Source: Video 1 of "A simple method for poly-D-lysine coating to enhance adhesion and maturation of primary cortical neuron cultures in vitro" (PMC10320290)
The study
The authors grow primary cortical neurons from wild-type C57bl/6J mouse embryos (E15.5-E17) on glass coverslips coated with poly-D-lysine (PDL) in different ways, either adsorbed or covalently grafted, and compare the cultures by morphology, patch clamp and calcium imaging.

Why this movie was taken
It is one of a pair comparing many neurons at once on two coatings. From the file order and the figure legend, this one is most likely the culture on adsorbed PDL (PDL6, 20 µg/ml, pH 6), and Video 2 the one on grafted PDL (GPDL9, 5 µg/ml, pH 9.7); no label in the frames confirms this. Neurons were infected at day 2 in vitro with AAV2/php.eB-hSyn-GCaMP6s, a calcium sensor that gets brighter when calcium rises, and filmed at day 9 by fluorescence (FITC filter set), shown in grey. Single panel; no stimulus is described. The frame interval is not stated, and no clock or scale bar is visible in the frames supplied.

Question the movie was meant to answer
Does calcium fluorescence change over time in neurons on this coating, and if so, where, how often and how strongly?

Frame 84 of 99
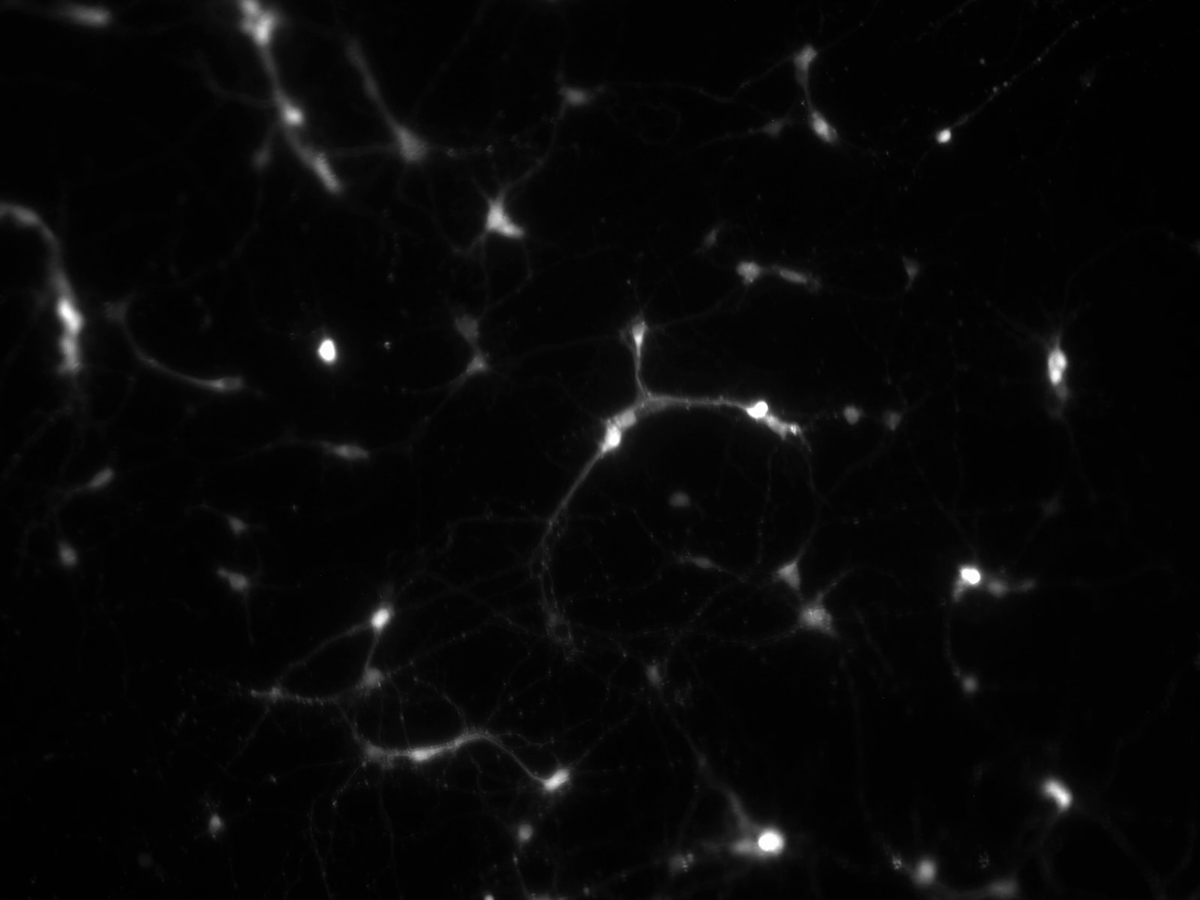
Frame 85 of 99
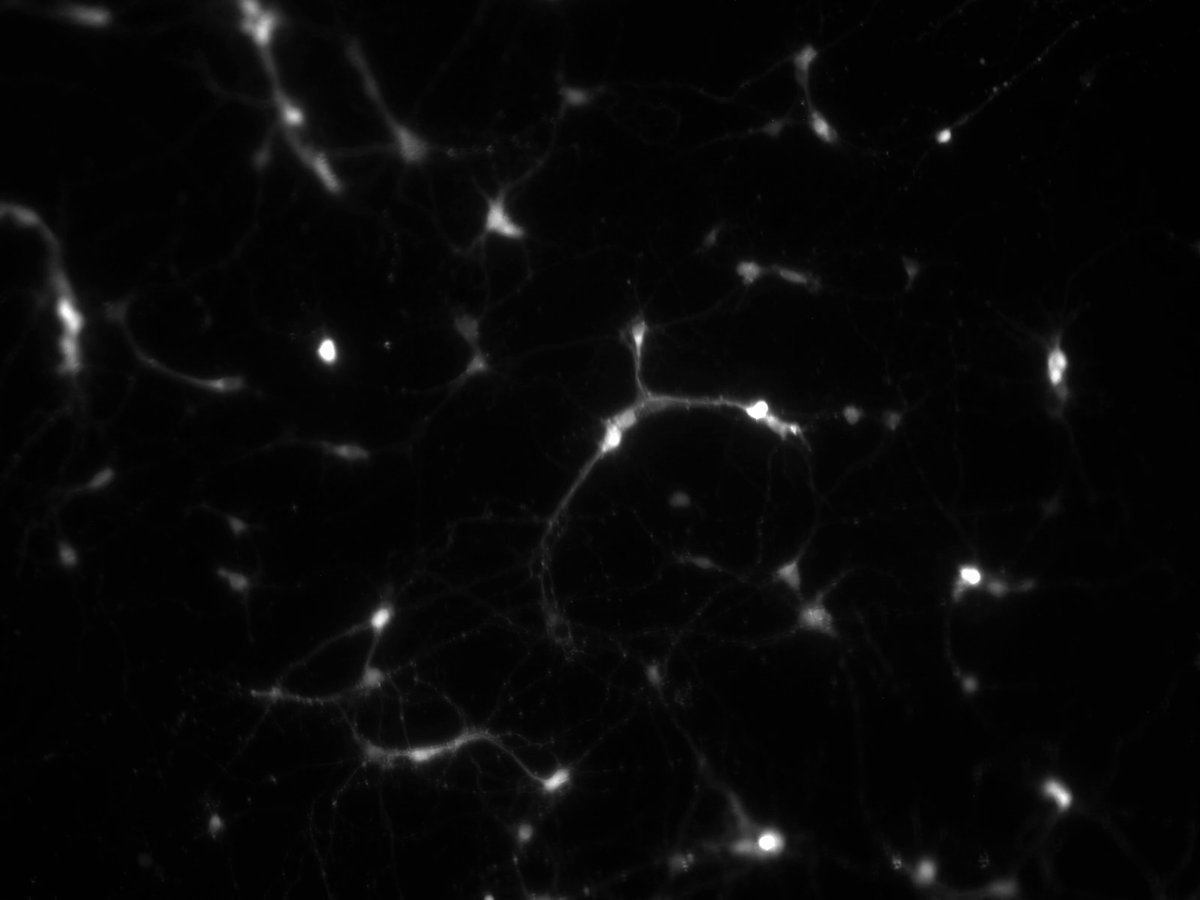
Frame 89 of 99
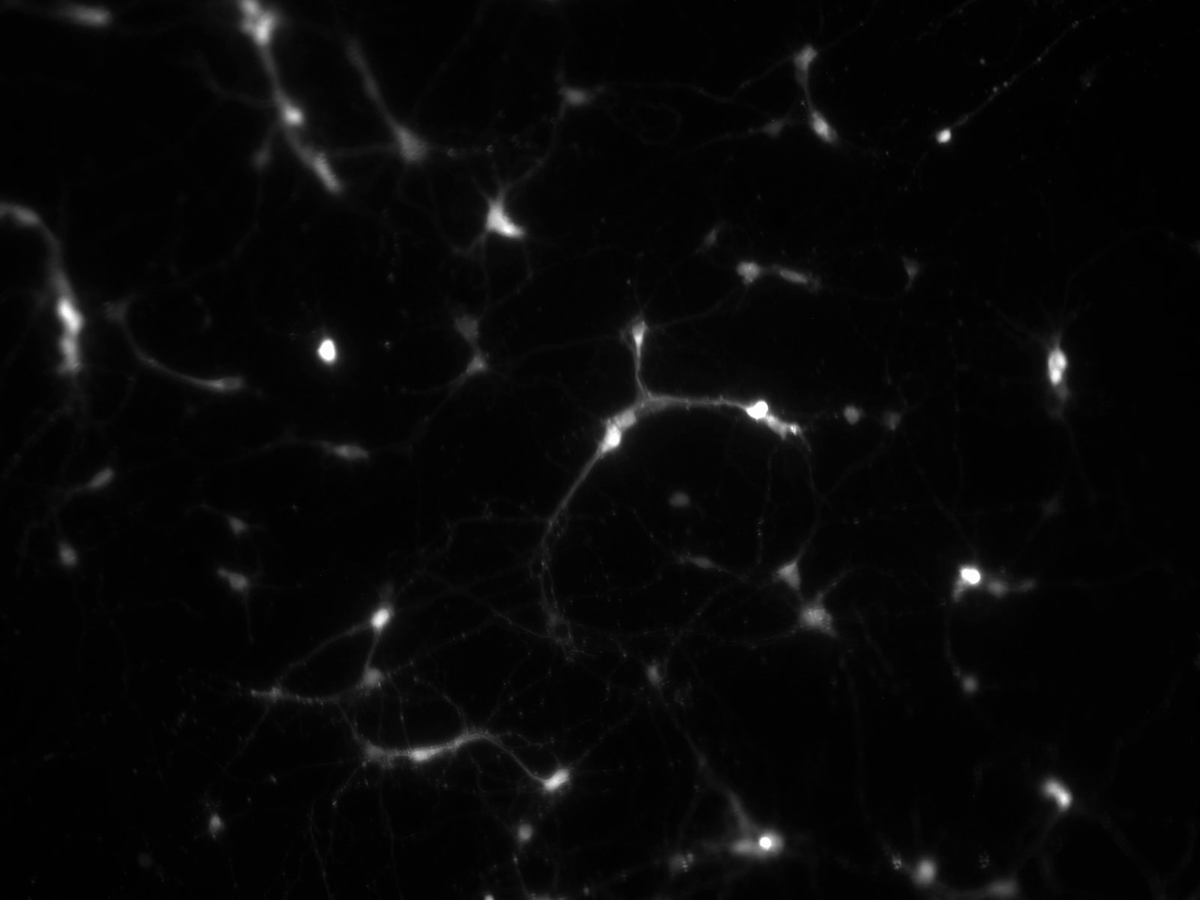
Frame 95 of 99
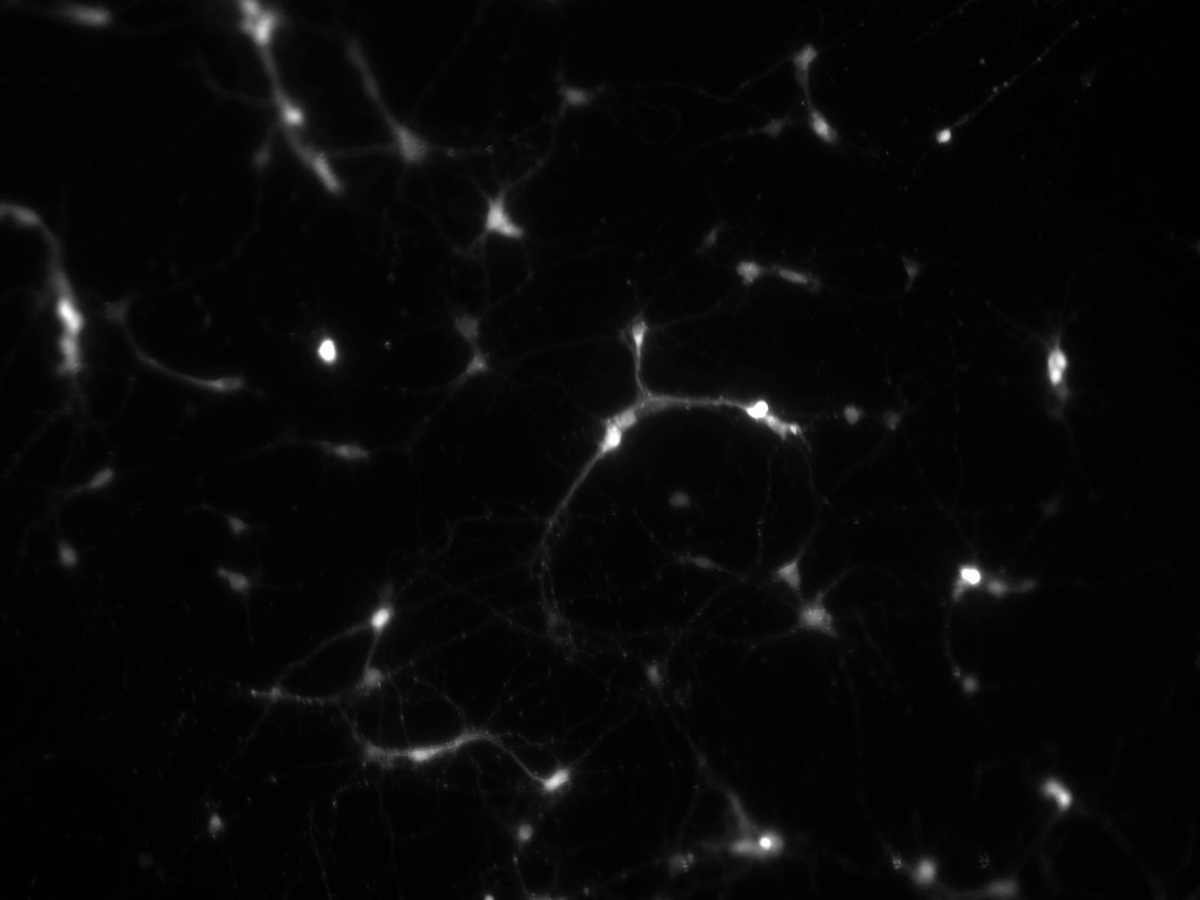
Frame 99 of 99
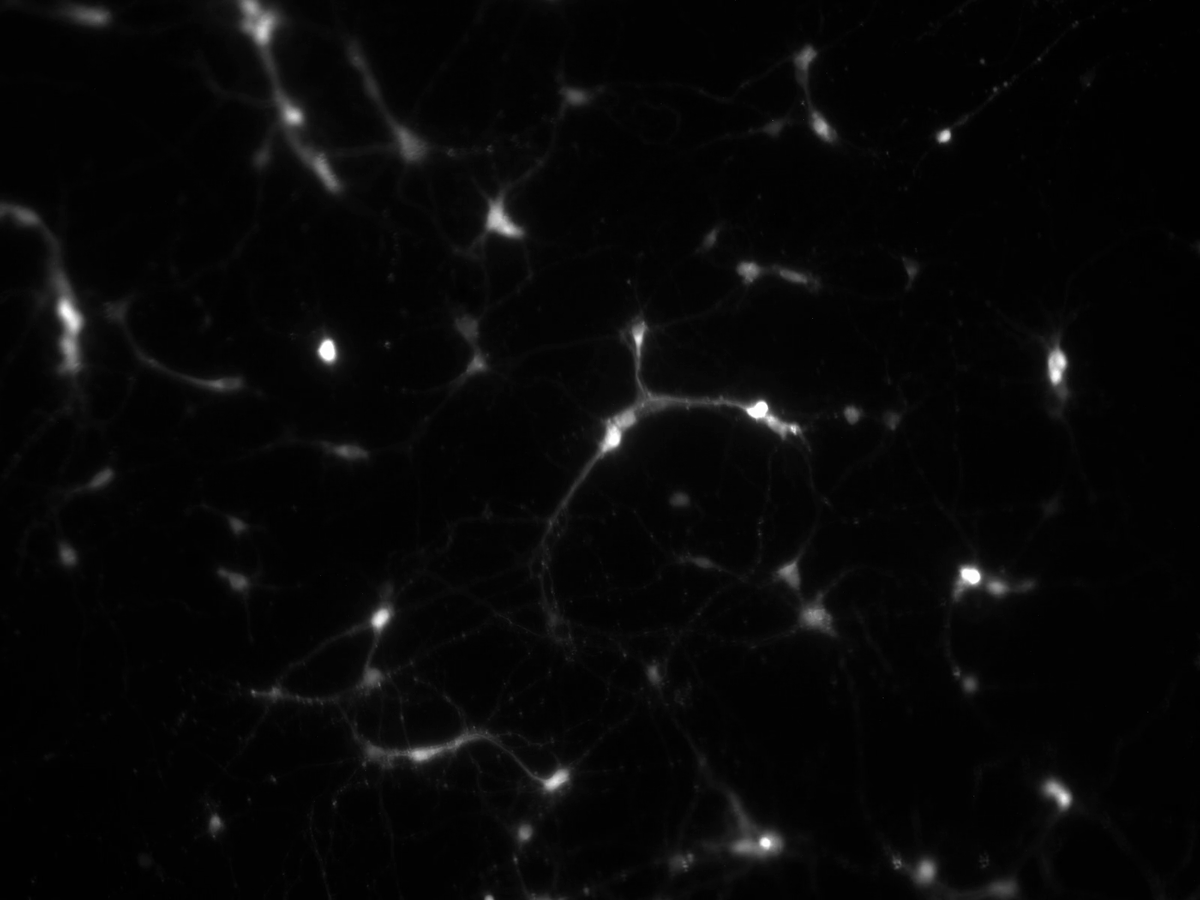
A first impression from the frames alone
A linked bundle and neurite cluster brighten together in one frame, a few frames after the first somata fire. Seen in the full-rate notes: the neurites rise about a tenth and one cluster soma about a sixth between frames 84 and 85, without a travelling front, then fade together. Background and most other cells do not change, so a lamp flash is unlikely. The change is too small to judge by eye on the contact sheets. Inference: either several linked cells received one synaptic volley, or one neuron with a long arbor fired and its axon or dendrites outline the bundle. The second reading is attractive because the gain is small and spread along neurites, as expected if only one of many bundled fibres is active. The apparent network event would then be one cell.

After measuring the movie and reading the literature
Several linked neurons brighten together once
Once, near the end of the movie, a curved bundle of nerve fibres and three cell bodies up to about 0.4 mm apart brightened within about half a second, which is most simply a small early network burst, although neither the cause nor the exact number of neurons was tested.

First, what could not be tested: there is one event in one movie, no blockers, no sparse labelling, and about 0.5 s between frames. The cause is inferred.

What is seen is solid. In these nine-day cortical cultures a curved fibre bundle and a lower-left group brighten between frames 84 and 85. Of 100 bright spots, 23 step up by at least 4% in that frame; no other frame after the file start has more than 6. Many of these spots lie on neurites, so this is not a count of cells. Background and bright bystanders stay flat, the image does not shift, and no other frame shows the same pattern. Compression does not make the event: frame 85 sits at an anchor-like position of the video coding, but 23 other such frames show at most 2 stepping spots. It could still hide weak gain in frames 82-84.

The first reader proposed either a shared volley or one long neuron. I favour a small network burst with at least two neurons, at about 70%. Two soma-sized objects fill from their centres and a third brightens as a ring around a saturated core; two of these lie about 0.4 mm apart. One of the three, the dim soma, had a transient alone around frame 20. Three other cells begin to rise in the four frames before.

Several measurements weaken this. I had claimed that the left neurite also fired alone earlier; a check along its length shows only a local spot, so I withdraw that. Different decay speeds do not separate cells, since parts that are plausibly one cell also differ. The lower-left soma and the bundle's soma were never seen acting apart, so their separateness rests on shape and distance. A single long neuron for everything stays possible at about 12%, and a single neuron for all but the dim soma at about 10%.

For the bundle alone, one active fibre remains open. The gain is narrower than the bundle at 8 of 13 positions, equal at 1 and wider at 4, and the upper and lower parts fade differently. One continuous fibre is allowed, not shown.

The paper reports flashes in neurites and cell bodies and plots four cells of this field, three active around this time, without discussing the event. Sparse bursts starting at this age are known (PMC6214252), as is co-firing of groups joined by filaments or bundles (PMC4154651; PMC3010988). Video 2 does not show this pattern (0 of 1). The observation is sound but ordinary.

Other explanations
1. One long neuron outlines everything (about 12%). For: near-simultaneous onset; somata 374 and 757 never seen apart; gain narrower than the bundle at 8 of 13 positions. Against: several soma-sized objects fill; soma 652 fires alone at frames 15-22.
2. Mixed: one neuron outlines bundle and lower-left cluster, and soma 652 is a second cell in the same burst (about 10%). For: as above. Against: soma 374 is centre-peaked and soma-sized, so an axon lying on it fits less well.
3. Unrelated cells coinciding by chance (about 6%). For: n = 1. Against: 23 spots against at most 6 in other frames, amid other onsets.
4. Lamp, exposure, focus or shift (under 1%): background and bystanders flat.
5. Video compression making the event or its synchrony (under 2%). For: blocks repeat exactly with a four-frame rhythm, and frame 85 is an anchor-like frame. Against: the other 23 anchor-position frames have 0-2 spots stepping, not 23. Compression may still hide weak gain in frames 82-84 and make the flat plateau of soma 652.

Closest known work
Nearest: PMC6214252 (opened): cultured neurons, calcium imaging, bursts from DIV 8-12 with about 20% of neurons roughly every 2 min. Same: age, sparse participation, low rate, about 1 s. Differs: Fluo-4, no bundle signal.
PMC4154651 (opened): clusters joined by filaments light up in sequence, some simultaneous within resolution. Differs: clustered cultures, fast and long recording.
PMC3010988 (opened): clusters linked by neurite bundles share bursts; electrodes, no neurite imaging.
PMC6783273, PMC10534818: search abstracts only.
Left as new: only that the bundle signal itself is visible and narrower than the bundle in places, once; not a new phenomenon.

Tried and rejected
- Flash, focus, shift: rejected.
- Codec anchor frame: 23 other anchor positions show 0-2 stepping spots; rises not concentrated on that phase in Video 1. In Video 2 rises of 2-15 grey levels are somewhat more frequent at phases 1 and 2, so some codec influence on timing cannot be excluded.
- Independent firing of the left neurite at frames 16-18: withdrawn, local spot only.
- Decay differences as proof of separate cells: withdrawn.
- Tracing one fibre along the whole bundle: not achieved; widths mixed, upper and lower bundle decay differently.
- Repeat of the pattern: none.
- Travelling front: not resolvable at about 0.5 s.
- Soma x643,y330: no rise.
- File-start jump (frame 1-2) excluded as artefact.
- Tail mask rises already at frames 81-82 (+14% at 83); noisy, unexplained.

